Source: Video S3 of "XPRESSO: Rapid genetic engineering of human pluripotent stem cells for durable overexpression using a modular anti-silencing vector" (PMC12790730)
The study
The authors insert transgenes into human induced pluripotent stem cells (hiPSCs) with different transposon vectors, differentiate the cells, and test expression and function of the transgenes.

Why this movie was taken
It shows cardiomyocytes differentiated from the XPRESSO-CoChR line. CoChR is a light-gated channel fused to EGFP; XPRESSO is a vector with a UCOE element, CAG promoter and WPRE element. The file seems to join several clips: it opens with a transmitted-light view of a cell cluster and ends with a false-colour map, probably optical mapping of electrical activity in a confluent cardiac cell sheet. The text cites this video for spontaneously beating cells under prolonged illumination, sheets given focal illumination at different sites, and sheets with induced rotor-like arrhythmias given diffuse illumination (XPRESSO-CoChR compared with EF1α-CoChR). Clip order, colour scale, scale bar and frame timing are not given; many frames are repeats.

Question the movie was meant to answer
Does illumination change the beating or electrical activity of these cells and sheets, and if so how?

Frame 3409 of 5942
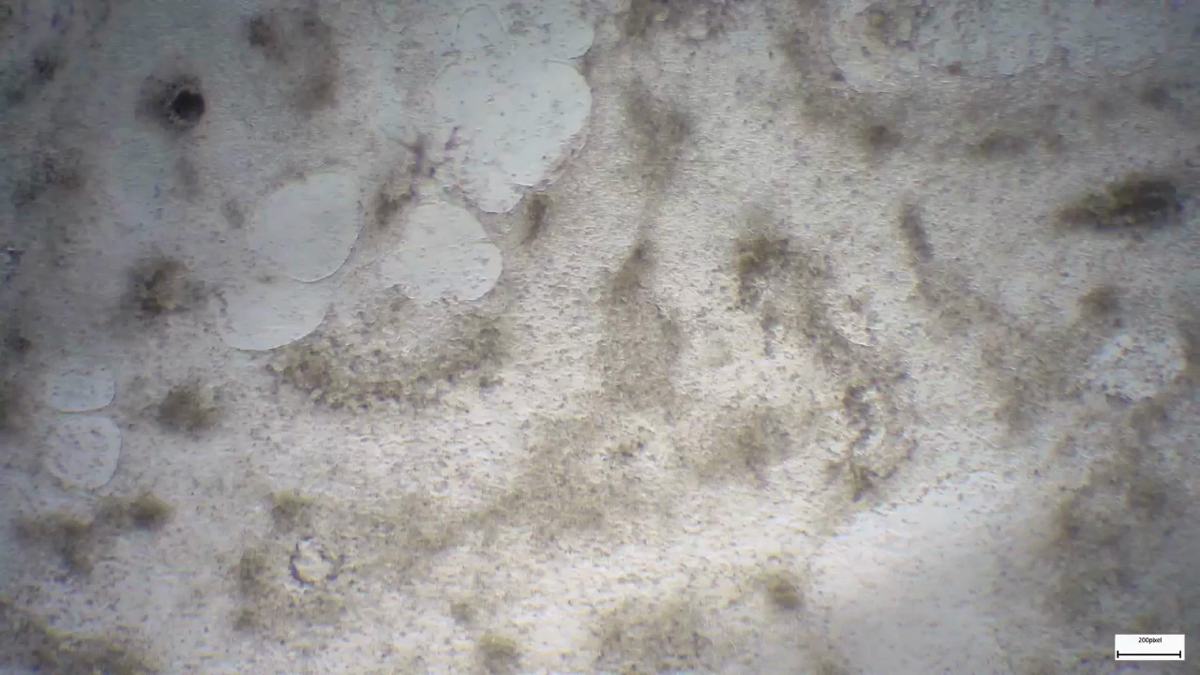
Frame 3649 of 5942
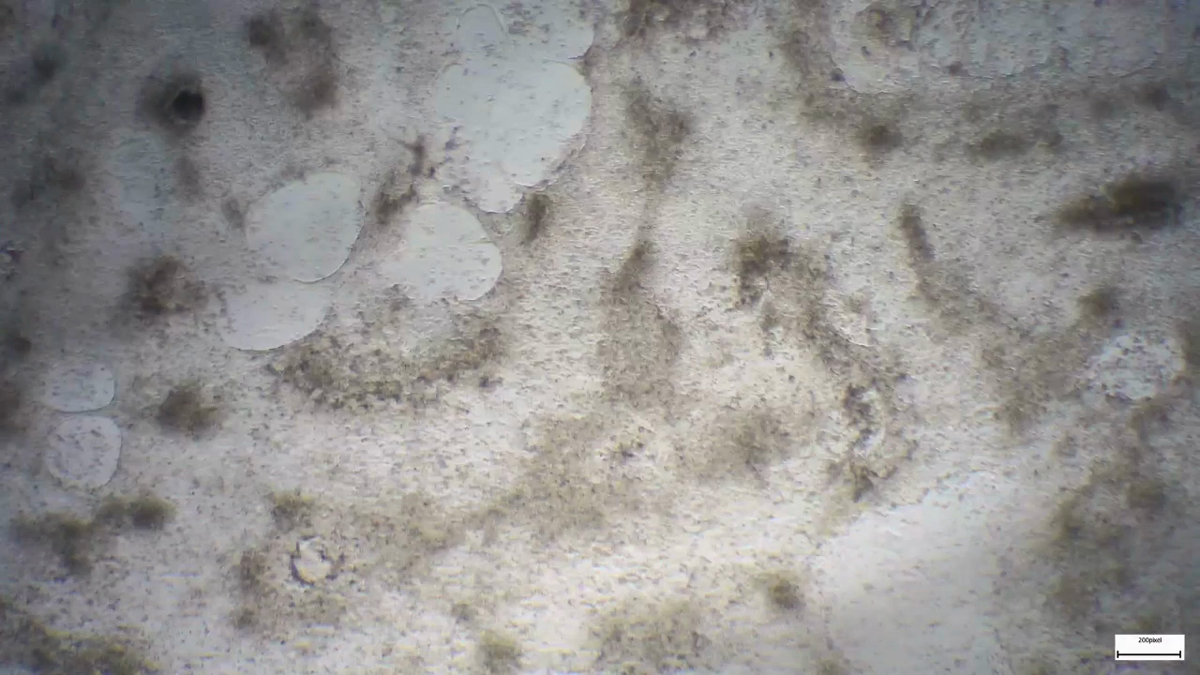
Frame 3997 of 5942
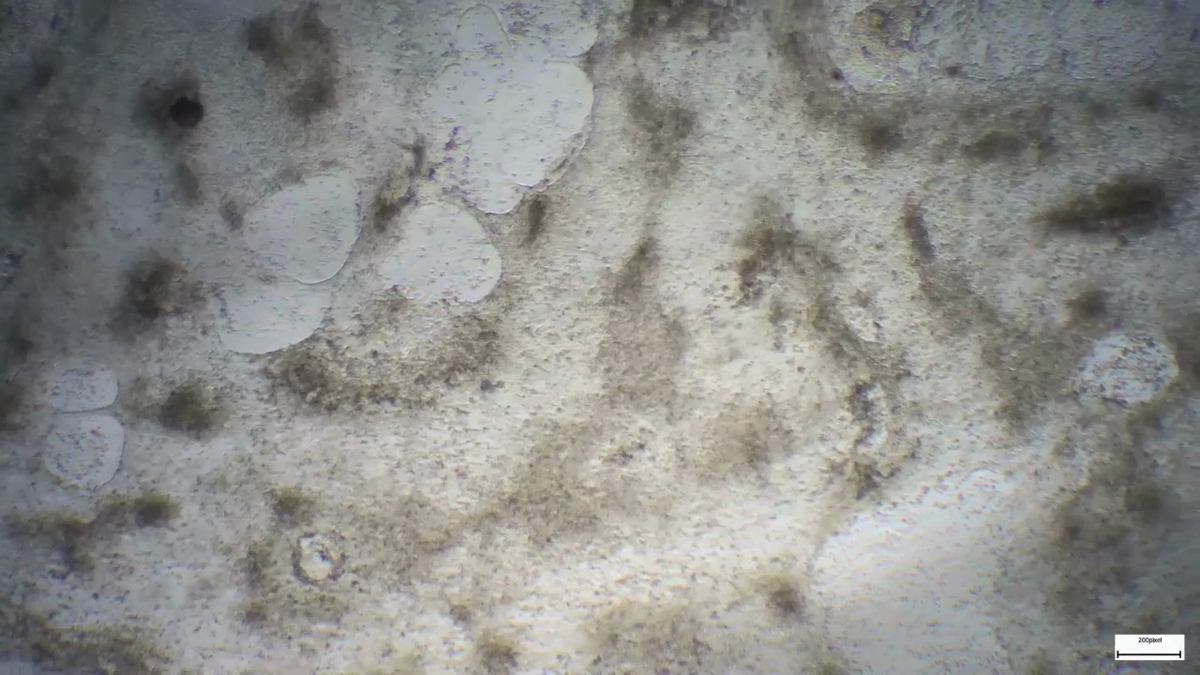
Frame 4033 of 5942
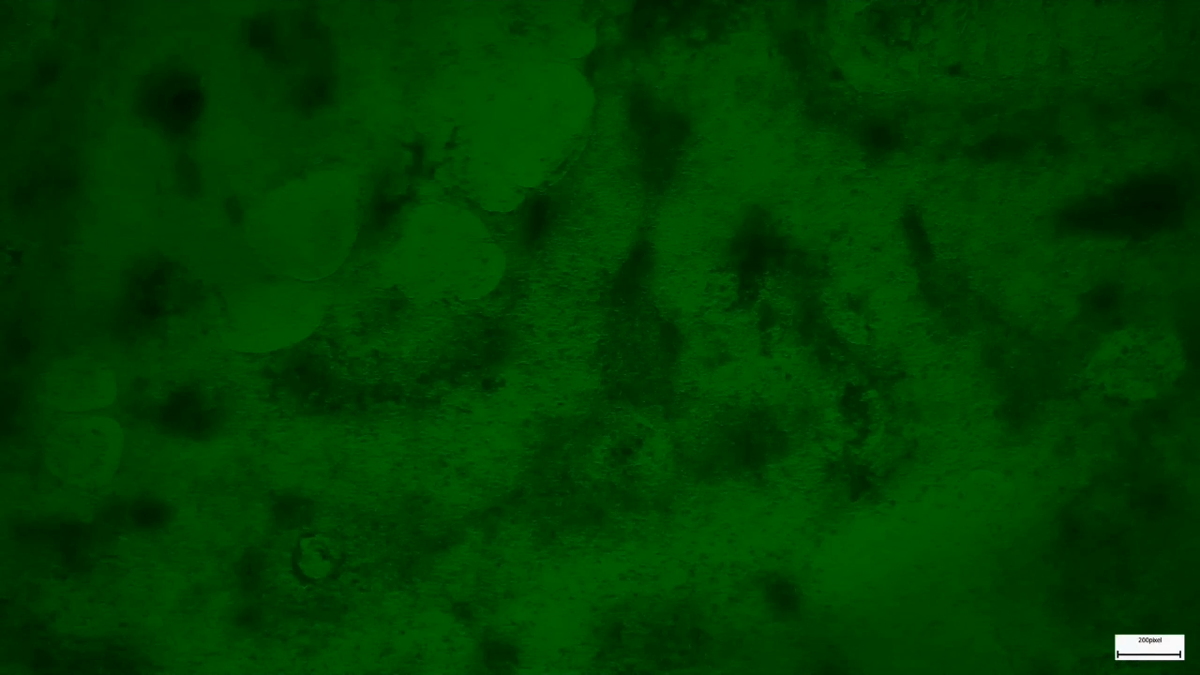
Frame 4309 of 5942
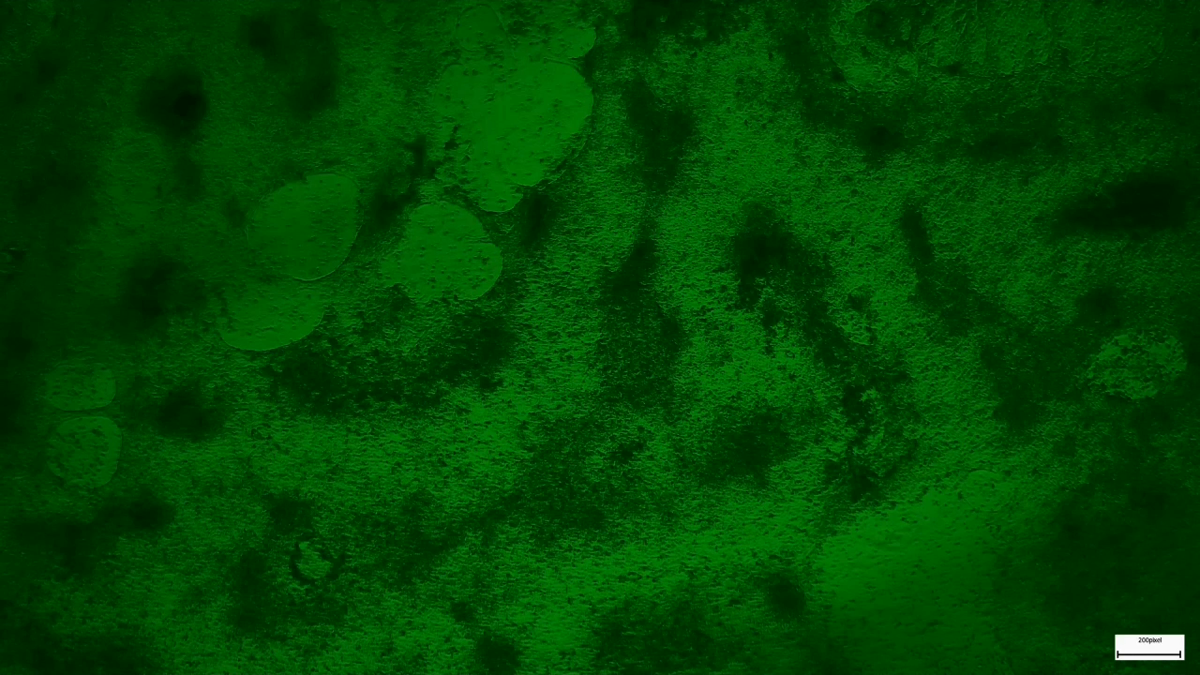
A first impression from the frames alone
The pause after light barely depends on how long the light lasted. After a moderate exposure (about 80 frames), a flash caught in one sampled view, and an exposure of almost 600 frames, motion returned each time about 100 to 120 frames after light-off. A build-up of sodium or calcium through CoChR, or gradual damage, should lengthen the pause with dose. Inference: light resets or extinguishes something in one step, and the delay is the time a fixed process takes, such as a pacemaker regaining its drive and capturing the sheet. Three exposures, one culture, sparse sampling.

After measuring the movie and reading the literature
Similar pauses after short and long light exposures
In one sheet of light-sensitive human heart cells, all three light exposures were followed by pauses of similar length although the longest exposure lasted about 30 times longer than the shortest, but in a second culture in the same video the longest exposure gave the longest pause.

Two decisive tests cannot be run: full-rate timing, because only every 10th frame is available and re-opening was refused, and randomised doses with voltage mapping. What follows is timing of motion in two cultures.

The observation stands at that resolution. In one XPRESSO-CoChR plate, 3 of 3 exposures (about 80, under 20 and about 590 frames) were followed by stillness. Noise was near 0.1 px against steps of 5-10 px when beating, and brightness kept drifting, so frames were not frozen. First motion came 90-110, 90-110 and 100-120 frames after light-off; half the patches had moved >1 px by 100-120, 100-120 and 120-140. The longest exposure was latest by every criterion, and by a strict >2 px criterion it reached 160-180. The agreement is therefore approximate, and weak dependence on exposure is not excluded.

A second XPRESSO culture, in the same file, speaks against generality. Its next beat came 100-120 frames after a flash train, 110-130 after about 80 frames and 190-210 after about 185 frames of light. Beating also slowed there, and dose is confounded with order in both cultures. Dose-independence thus held in 1 of 2 cultures.

The reader's mechanism is partly supported. A brief flash stopping the rhythm fits a switch-off that saturates quickly. A single pacemaker with a fixed delay does not fit well: first motion ran from the right, from both edges and from the left in the three recoveries. Apparent period lengthened from 20 to 30-38 frames, and returned to 20 in 1 of 3 recoveries, the one filmed longest before renewed light. Aliasing could affect these periods. Suppressed automaticity with warm-up is my preferred inference; re-entry ended by light is the main rival.

The EF1a-CoChR movie gave no long pause in 0 of 3 exposures, although motion was reduced for about 5-15 frames after light. Opsin-free movies beat in GFP views but include no light-off. Figs 4 and 5E show weaker expression and current in EF1a cells, but light strength is not matched.

The paper reports silencing, not this pause, in the passages and Figs 3, 4 and 5 that I opened; supplementary figures were unavailable. Reversible silencing by sustained light in spontaneously beating human tissue is published (PMC10730631). What is left as new is small: three similar pauses in one plate, with one culture partly contrary.

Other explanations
1. A re-entrant rhythm ended by light, then escape beats (about 20%). For: very regular fast motion before light; one flash abolishes several apparent cycles; XPRESSO rotors end with light (47 attempts, Fig 5F). Against: the rate recovered gradually after B, not by a jump; no rotor was seen in this plate. Test needed: voltage mapping; cannot be run.
2. Dose-dependent ion load or damage (about 35% that a component exists). For: longest exposure latest in both cultures (3 episodes each); slower crossing and incomplete rate recovery after C. Against: flash B and exposure A give the same delay to within 10 frames; beating returned 5 of 5 times where the prolonged or flash pause was followed by visible film in the plate and the silencing cluster. Dose is confounded with order. Test needed: randomised doses; cannot be run.
3. Delay is about one spontaneous cycle. Fits the cluster for its two shorter episodes (100-130 against 105-120), not its longest (190-210 against 110-140), and not the plate (about 5 apparent pre-light cycles, or about 3 post-light). Aliasing could change the plate count.
4. Imaging artefact (frozen frames, camera adaptation, drift): excluded for the stillness by noise floor and continuing brightness drift; camera smear could hide motion for the first 5-15 frames only.
5. Blue light or filter switch without opsin: disfavoured by EF1a-CoChR, 0 of 3 long pauses; light strength is not known to match, and the opsin-free movies lack a light-off.
6. Chance agreement of three events: cannot be excluded.

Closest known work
Nearest: PMC10730631 (passages opened), BiPOLES hiPSC engineered heart tissue. Same: short pulses pace, sustained light reversibly stops contraction in spontaneously beating human tissue. Differs: different opsins; the passages I read report time to stop, not time to restart against exposure.
PMC6304430 (passages opened): GtACR1, 16, 32 and 64 s light holds cardiomyocytes depolarised and blocks re-excitation, reversibly. Cells are electrically paced, so spontaneous restart is not read out.
PMC8721037 (passages opened): Gi opsin in ES-cell cardiomyocytes; block depends on light duration, recovery is measured; different mechanism.
PMC4332283 (passages opened): overdrive suppression in guinea pig ventricle; recovery interval lengthens with faster pacing; no light.
PMC12900431 (passages opened): light-driven phase resetting of hiPSC-CM spheroids; no post-silencing pause in the passages read.
Left as new: only the comparison of pause with exposure in CoChR cells, 3 events in one plate, with a second culture partly against it. Searches covered titles and abstracts of open papers only.

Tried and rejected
Frame differences alone could not separate brightness drift from motion; replaced by patch registration. Registration of the pacing cluster clip against a silencing-clip frame failed (offset near 19 px); replaced by template correlation. Re-opening Video S3 for finer sampling was refused. mmc3 flashes labelled 0.5 Hz recur every 60 frames, suggesting 30 frames/s there; not carried over to the plate, so no seconds are given. Correction to my first draft: half-field delay is A 100-120, B 100-120, C 120-140 at >1 px, and C is 160-180 at >2 px; first motion after C is 100-120; the EF1a control shows briefly reduced motion after light.

